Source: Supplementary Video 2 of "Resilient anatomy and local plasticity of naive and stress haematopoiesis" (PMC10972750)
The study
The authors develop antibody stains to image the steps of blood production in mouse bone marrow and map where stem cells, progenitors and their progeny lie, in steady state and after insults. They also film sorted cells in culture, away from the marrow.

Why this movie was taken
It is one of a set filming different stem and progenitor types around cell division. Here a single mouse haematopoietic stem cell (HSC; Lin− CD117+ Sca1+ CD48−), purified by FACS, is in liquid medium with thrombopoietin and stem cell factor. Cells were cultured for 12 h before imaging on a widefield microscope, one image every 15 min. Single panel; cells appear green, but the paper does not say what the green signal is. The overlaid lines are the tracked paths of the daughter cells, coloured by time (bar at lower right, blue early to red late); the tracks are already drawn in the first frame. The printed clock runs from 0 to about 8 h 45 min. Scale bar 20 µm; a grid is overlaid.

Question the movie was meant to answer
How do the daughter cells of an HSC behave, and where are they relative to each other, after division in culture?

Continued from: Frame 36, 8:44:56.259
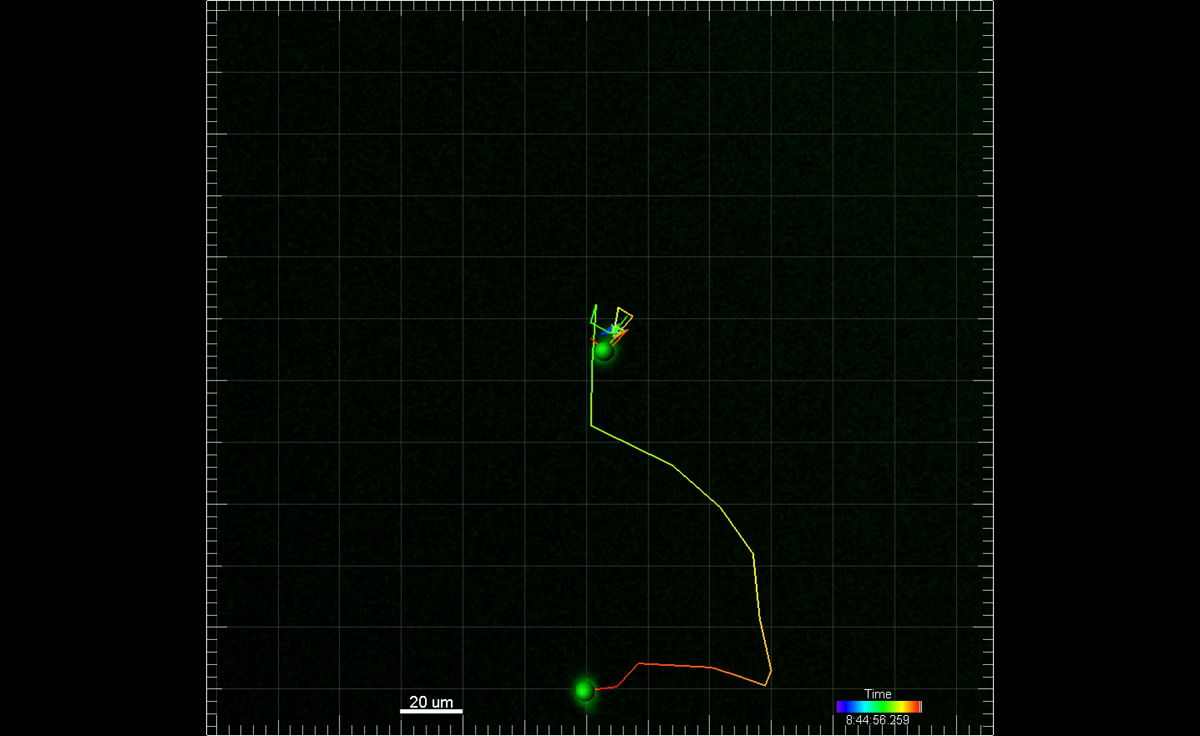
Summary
In marrow, stroma supplies haematopoietic stem cells (HSCs) with growth signals and adhesive contacts. Here thrombopoietin and stem cell factor supply signals without that scaffold. From 0:00 to 4:45 a single HSC jostled within a cell diameter or two of its starting point, repeatedly reversing. It divided between 4:45 and 5:00, about 17 h into culture; cytokinesis itself fell between images. The glow around each daughter was a little over half the mother's and nearly equal in the two.

The daughters began roughly touching, were 16 µm apart by 5:45 and 33 µm by 6:00. One then travelled at up to 2 µm/min, with her path turning at intervals. She stalled near 7:30, turned sharply by 7:45 and regained speed by 8:15, as a crawling cell does when it repolarises. Her sister shuttled around the birthplace, reversing as the mother had but with steps nearly twice as long (mean about 5 against 3 µm). Their separation peaked near 124 µm at 7:15, narrowed to 102 µm and ended near 110 µm, without reunion. Actin-driven crawling is probable, but local currents acting on a loosely attached cell remain possible.

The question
The movie answers it partly. For this pair the spatial outcome is clear: the sisters do not stay together. They are about 47 µm apart at 6:15 and about 110 µm at 8:45, and the drawn tracks match these positions. Their behaviour is unequal, with one covering about 225 µm of path and the other confined near the birthplace. The sisters' steps are uncorrelated, which excludes a single uniform current, and nothing suggests attraction.

The study's companion movies place this pair. Two daughters of a multipotent progenitor also part, ending about 75 µm apart, while two granulocyte-progenitor daughters remain in contact for over 7 h. Liquid culture therefore does not by itself pull sisters apart, although the conditions may differ.

Cause is not resolved. Images 15 min apart leave early identities uncertain around 5:45, and no marker reports fate, adhesion or polarity. One pair also cannot show how often HSC daughters separate, or whether marrow would hold them together.

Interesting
1. Motility rises after division: one daughter starts sustained travel within about an hour, and even the quieter one out-steps the mother. In the multipotent-progenitor movie a round, stationary mother likewise yields two travelling daughters, often with projections trailing behind them, so exit from mitosis may trigger crawling. Confidence is low to moderate with one pair of each. Test: film many HSCs at 1–2 min intervals with an actin reporter, and include passive beads to measure flow.

2. The sisters seem to differ in persistence more than in capacity: the quieter one made a 15 µm step by 7:30, then reversed. Partial anchorage could explain this, or unequal inheritance, although the visible signal was shared evenly. Confidence is moderate for the pattern, low for the cause. Test: vary the coating, block integrins, inhibit Rac or Arp2/3, and compare sister pairs.

3. The HSC divided about 17 h into culture. In other work mouse HSCs rarely entered cycle before 24 h and first divided at about 40 h on average (PMC3672217), or half had divided only by 53 h (PMC7663432), in different cytokine mixes. This cell may already have left G0, or been a less primitive cell within the sort gate. Confidence is low. Test: time first divisions with a cell-cycle reporter, add CD150 to the sort, then transplant separated daughters to relate timing and motility to stem cell function.

